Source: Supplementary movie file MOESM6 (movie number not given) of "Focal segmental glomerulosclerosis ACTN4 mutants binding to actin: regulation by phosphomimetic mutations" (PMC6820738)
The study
The authors express the actin-crosslinking protein alpha-actinin-4 (ACTN4), wild type or mutated, in cultured cells. They compare disease mutations in its actin-binding domain (such as K255E) and an artificial mutation there (Y265E), with or without glutamic acid at tyrosines 4 and 31 to mimic phosphorylation. They test actin binding, location in the cell and cell migration.

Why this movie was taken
It appears to belong to the live cell tracking assay. Cells were transfected for 16 h with ACTN4 tagged with eGFP, then imaged by fluorescence microscopy at 37 °C every 10 min for 6 h; the 37 frames fit this. The single grey channel should be the eGFP signal, showing where the tagged ACTN4 is. The file has no informative caption or label, so the ACTN4 version is unknown. The cells are probably WM1158 human melanoma cells, but this is not certain. No scale is given.

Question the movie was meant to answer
How does a cell expressing this ACTN4 version move and change shape over time, and how is the tagged protein distributed in it meanwhile?

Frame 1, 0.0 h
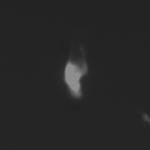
This cell is a single adherent, migratory cell, probably a human melanoma cell, that has spent about 16 hours making eGFP-tagged alpha-actinin-4. ACTN4 is an antiparallel dimer with an actin-binding domain at each end, so it ties filaments together behind the leading edge, along stress fibres and near focal adhesions. A crawling cell must keep remaking those links: actin polymerisation pushes a protrusion out, adhesions hold it, and myosin pulls the rear in. In other work, K255E binds actin more tightly than wild type, which may make the network too stable to remodel. The movie tests how a cell carrying one ACTN4 version, unknown here, moves over six hours.

At the start the cell is already polarised. Its tagged ACTN4 signal is strongest in a compact, elongated body, while a much fainter, thin extension with brighter margins reaches out from one end and the opposite end tapers bluntly. The faint sheet is probably a flat lamella, although it could be a trailing region; one frame cannot give direction. The bright body probably reflects cell thickness and abundant cytoplasmic protein as much as actin binding, and its flat, near-saturated signal hides any fibres. Only a small part of a second expressing cell is in view, well apart, so this cell appears free of contact with other expressing cells.

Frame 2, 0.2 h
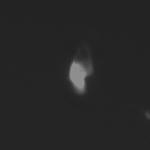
The cell keeps its polarity over these ten minutes while subtly reshaping, and little of its apparent displacement can yet be credited to crawling. The body and faint extension shift together, and the visible part of the second cell moves in roughly the same direction, so stage drift probably contributes.

Relative to its own side notch, the blunt end has drawn in slightly and the ACTN4-rich body is a little more compact. This would fit myosin pulling in a rear whose adhesions are loosening, which mildly favours the faint extension being the front, but one small change could also come from focus. The thin extension persists, its margins now appearing to converge into an arch around a dim centre. Those margins may hold crosslinked actin bundles, or simply be thicker edges. The ACTN4 signal stays concentrated in the body, with no clear redistribution into the extension.

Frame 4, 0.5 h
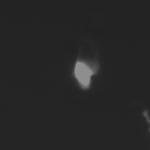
The cell now appears to be drawing its blunt end in while its thin extension broadens, which strengthens the reading of that end as the rear. The blunt tail shortens relative to the side notch in both ten-minute steps, so this is less likely to be a focus flicker. Myosin contraction with rear adhesions letting go would probably produce it. The body, meanwhile, widens along its border with the extension, whose margins spread apart and grow dimmer, as expected if a lamella flattens and thins.

The body shifts mainly sideways, toward the notch, rather than along the extension's axis. Drift explains this less well than before: in the second step more of the second cell comes into view, extending toward this one. Some crawling or asymmetric spreading is therefore likely, though drift is not excluded. Tagged ACTN4 stays concentrated in the body, and no distinct band marks the extension's leading edge.

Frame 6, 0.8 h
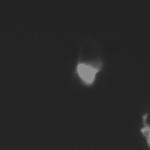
The cell is shortening front to back and widening across, so its long body is becoming a broad wedge behind the thin extension. The tail draws in at each ten-minute step and the side notch grows shallower, consistent with sustained myosin contraction and rear detachment. The body's opposite border does not advance evenly: its notch-side shoulder swings outward and forward, while the far shoulder drops back slightly. The body is therefore mainly compacting and pivoting so far, with little net travel along its axis.

The extension widens with the body, and its faint arch may reach slightly farther out, which fits a spreading lamella, though the signal there is barely above background. ACTN4 stays concentrated in the body, so contraction has not visibly moved it to the front.

The second cell brings more of itself into view, with a brighter ACTN4-rich node below its slender arm. That part advances toward this cell as this cell's body shifts the opposite way, so shared stage drift cannot explain both movements. The two remain well apart.

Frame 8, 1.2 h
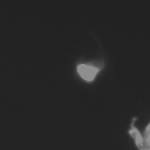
The first cell continues to gather its rear into a shorter, wider body, probably by myosin contraction as rear adhesions release. The tail withdraws mostly in the second ten minutes, and the side notch almost straightens out, leaving a rounded wedge. The body's border with the extension barely advances, so this remains compaction more than forward crawling.

The extension becomes asymmetric: its notch-side margin bows outward and reaches slightly farther, while the opposite margin fades close to background. The surviving arc could be a crosslinked actin bundle or a thicker lamella edge, and the lost margin may have thinned or retracted; a signal this weak cannot tell. ACTN4 remains concentrated in the body.

The second cell's slender arm and ACTN4-rich node travel together in both steps, narrowing the gap but moving largely past this cell rather than straight at it. A second broad limb now appears beside them, joined near the base, so this is probably a forked cell, though two touching cells are possible.

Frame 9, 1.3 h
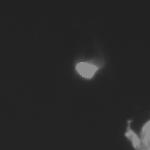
The first cell's body now begins to travel toward its extension, where earlier it mostly compacted in place. Its front border and its tail both advance, the tail slightly more, so the rounded wedge moves as a unit with little further shortening. Rear contraction pulling the body over adhesions nearer the front would explain this, but ten minutes is too short to call it sustained crawling. Sideways the body hardly moves, so its earlier drift toward the notch-side shoulder has stopped.

The extension's outer arc fades almost to background, leaving a diffuse haze beside that shoulder. The lamella may have thinned or its actin bundle come apart, and retraction into the body is equally possible. The arc was already so weak that one frame's fading may not be real, so its role as the front remains unproven. ACTN4 stays concentrated in the body.

The second cell's arm and node keep moving together, slightly backward along the arm's axis, opposite to the first cell's advance, while its broad limb presents a larger, rounded border. Its sideways travel is also much larger than the first cell's. Drift therefore explains little of either movement.

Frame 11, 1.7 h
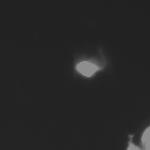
The first cell keeps drawing its rear in, but its forward travel is slow: the tail narrows to a point and advances over both steps, while the front border becomes convex and moves only a little. This suggests continued contraction and rear release, with modest body translocation.

The extension's notch-side margin becomes distinct again as a curved strand running into a pointed shoulder, so complete disassembly, considered earlier, now looks unlikely. Its visible tip draws closer to the body as the strand brightens, most clearly in the second step. Probably a tethered margin is shortening and thickening, concentrating ACTN4 along it, although a focus change could add contrast. This weakens the reading of the extension as an advancing front.

The second cell withdraws its slender arm and ACTN4-rich node together, faster in the first step, with the arm's length largely preserved. Its broad limb recedes about half as far, so drift alone cannot explain the movement; contraction probably pulls the whole branch back, though two neighbouring cells remain possible.

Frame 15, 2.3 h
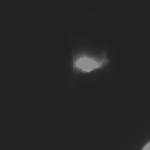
The first cell mostly holds its place, then shifts its body toward the extension in the final ten minutes. Front border and tail move together with little further shortening. Release of remaining rear adhesions under stored tension could produce such a step, although one step does not establish sustained crawling. The second cell's broad limb recedes the opposite way in that step, so shared drift cannot explain both motions.

Before this advance, the curved strand's tip draws back and swings outward, chiefly between 1.8 and 2.0 h. It ends as a short spur on the notch-side shoulder, where ACTN4 signal is clearer. This supports a shortening, thickening margin more than an advancing lamella. A fainter haze beside the body's front border becomes broader; it could be new thin spreading, but defocus is equally plausible. Most ACTN4 remains in the body.

The second cell's arm and node continue withdrawing out of view, while its broad limb first widens, then recedes fastest at the end.

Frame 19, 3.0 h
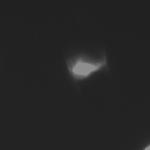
The first cell's forward shift does not last: after one more small advance, its body slips back away from the extension, fastest between 2.7 and 3.0 h. The second cell's border recedes roughly the same way, so drift may contribute, but the body also moves back relative to its own notch-side spur. The cell therefore seems to be moving its body between attached edges more than crawling persistently.

The spur stays nearly in place while its connection to the body lengthens into a clearer, tapering arm. An adhesion there probably resists the pull, with ACTN4 crosslinking actin along the arm, although cytoplasm drawn into it would also raise the signal. A faint margin fans outward from the opposite shoulder, supporting the earlier suggestion of thin spreading. A weak fringe also appears behind the body, perhaps new spreading or trailing cytoplasm. Rear retraction has thus paused, and the front-rear assignment looks less secure. Most ACTN4 remains in the body.

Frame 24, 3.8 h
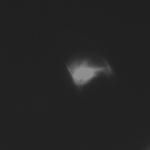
The cell is now probably reversing, but not in one smooth step: it briefly spreads its old extension side again, then withdraws it while the body fills the fringe at the old tail. The body's lower part becomes a pointed cone by 3.3 h and keeps filling afterward, yet the faint tail tip barely moves. Cytoplasm is therefore moving into a process already laid down, rather than the tip pushing outward. That near-stationary tip also makes drift a poor full explanation, although the second cell recedes almost out of view in a similar direction.

On the extension side, faint margins reach outward from both shoulders between about 3.2 and 3.5 h, probably a thin sheet spreading without gaining a lasting hold. Both then collapse toward the body by 3.8 h, brightening into straight strands as they shorten. This fits ACTN4-crosslinked actin bundles shortening under myosin tension, though sharper focus may add contrast. The spur, earlier seen as nearly fixed, now slides outward and back, its arm stretched thinner, so any adhesion there is slipping or being remade. The early assignment of the extension as a stable front now looks wrong. Most ACTN4 stays in the body.

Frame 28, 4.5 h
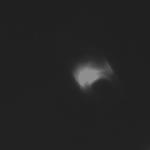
The cell now moves its body sideways toward the spur instead of simply reversing along its old axis, as the last note suggested. The spur, which was sliding, stays almost in place while the body closes on it, so its adhesions probably hold again and give contraction something to pull against; a fixed spur also argues against drift. On the opposite side, the straight margin strand pulls in, fastest between 4.0 and 4.3 h, and loses its sharp tip as that shoulder rounds. This would fit adhesions there letting go, so that side is probably the new rear.

The thin arm shortens and broadens into a faint fan crossed by streaks, above a smooth concave free edge like those of membrane under tension between anchors. The streaks could be ACTN4-crosslinked actin bundles, or folds. Meanwhile the old tail fills slightly farther, so the cell has not committed to one front. Most ACTN4 remains in the body.

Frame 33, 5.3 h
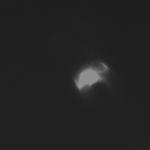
The cell stops its sideways travel and mostly tightens around a nearly stationary body. The spur, which seemed firmly held in the last note, draws in toward the body and swings toward the old extension, mainly between 4.8 and 5.2 h, so its adhesions are probably slipping or being replaced. As it shortens, the streaked fan gathers into a brighter hooked rim around a dim interior. This fits ACTN4-crosslinked bundles merging under myosin tension, although a folded edge or sharper focus could also add contrast.

Across the cell, the rounded shoulder re-forms as a straight, ACTN4-rich strand running to the old tail, so the last note's release of that side as a new rear now looks incomplete. The strand's lower end reaches slightly farther out by about 5.0 h, then stalls. Beyond it, the faint fringe spreads slowly outward and strengthens although the body stays put, as a thin lamella might. With the edges moving in different directions, drift cannot explain the change. The cell keeps remodelling its edges, but no stable front is established.

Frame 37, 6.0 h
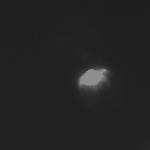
The cell pulls its separate edges into one compact body while a faint fringe keeps broadening on the old-tail side. Its hooked rim sinks toward the body, mainly between 5.3 and 5.7 h, and the dim gap closes by 6.0 h, leaving a short ACTN4-rich nub. Myosin tension on crosslinked actin probably collapses this thin sheet, although cytoplasm flowing into the gap would also fill it with signal. Barely detectable signal remains beyond that border.

Across the cell, the straight strand merges into a rounded flank by 5.5 h, so its re-formation was temporary. The tail point draws in and the concave edge fills outward, as if anchors there loosen and tension along that edge eases. The fringe beyond it is probably a new lamella opposite the collapsed extension: the body's extension-side border becomes more than twice as steep as the fringe spreads, so general defocus explains this poorly.

The body does not follow the fringe. It shifts sideways toward the former spur by about a tenth of the cell's starting length, though with the second cell out of view drift could contribute. Reversed polarity is thus suggested but unproven. The movie ends with active reshaping but no sustained crawling, which cannot identify the ACTN4 version.

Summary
A crawling cell moves by pushing out a thin front, anchoring it with adhesions and contracting its rear with myosin. ACTN4 crosslinks the actin that carries these forces, and its links must release for the cell to change shape.

Here the cell starts elongated, with a faint, thin extension at one end. From 0 to 1.7 h it draws in the opposite end and becomes a compact wedge, while the extension thins, widens and then retracts into a curved strand. Between 1.2 and 2.5 h the body advances toward the extension by about a fifth of the cell's starting length, then gives all of this back by 3.8 h. The extension side briefly spreads again at 3.2–3.5 h and collapses, leaving the body between a lateral spur on a tapering arm and a straight strand on the other flank, while the old tail refills. The body moves toward the spur by 4.5 h, then stalls. By 6.0 h the edges have collapsed into one compact body, with a broad faint fringe opposite the lost extension. Contraction and adhesion release probably drive these changes, but neither myosin nor adhesions were labelled.

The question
The movie answers partly. This cell reshapes continually but hardly travels: its net displacement is a little under half its starting length, almost all of it sideways. About 70% of that arises in the first 0.8 h; the second cell moves the same way only until 0.3 h, so drift can explain only part. Single cells in the paper's four companion movies, also without construct labels, end roughly 0.9 to 1.7 of their starting lengths away, so this is the least displaced of the five, although one companion has a still more winding path. Tagged ACTN4 stays concentrated in the thick body throughout. Weaker signal marks the extension margins (0.0 h), the curved strand (1.7 h), the spur and flank strand (3.8 h) and the final nub and fringe. No bright leading rim forms like the one in one companion cell. Near-saturated body signal, cell thickness and blur prevent separating actin-bound from soluble protein. One cell per movie, with no construct named, cannot show whether this ACTN4 version alters migration.

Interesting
First, the thin protrusion changes sides: by 6.0 h only a trace of signal remains where the extension was, and a fringe that has built up since about 4 h lies opposite. The body's steep border changes sides too, from the old tail (1–2.5 h) to the old extension (5.7–6.0 h), which general defocus would not produce. Polarity may be reversing because no front stabilises, but the body has not followed. Longer imaging with a membrane marker and a Rac activity sensor would test this.

Second, retracting margins brighten into strands, notably by 3.8 h. Tension may gather ACTN4-crosslinked bundles; thickening or refocusing could look the same. Confidence is low to moderate. Confocal imaging with LifeAct and a soluble volume marker, with and without blebbistatin, would separate these.

Third, the neighbouring expressing cell brings its limbs into view by 1.3 h and is nearly gone by 3.8 h, while the main cell stays local. Motility may vary with expression level or cell state. Confidence is low, because it is only partly visible and could be two cells. Tracking many whole cells with drift correction, against eGFP intensity, would test it.

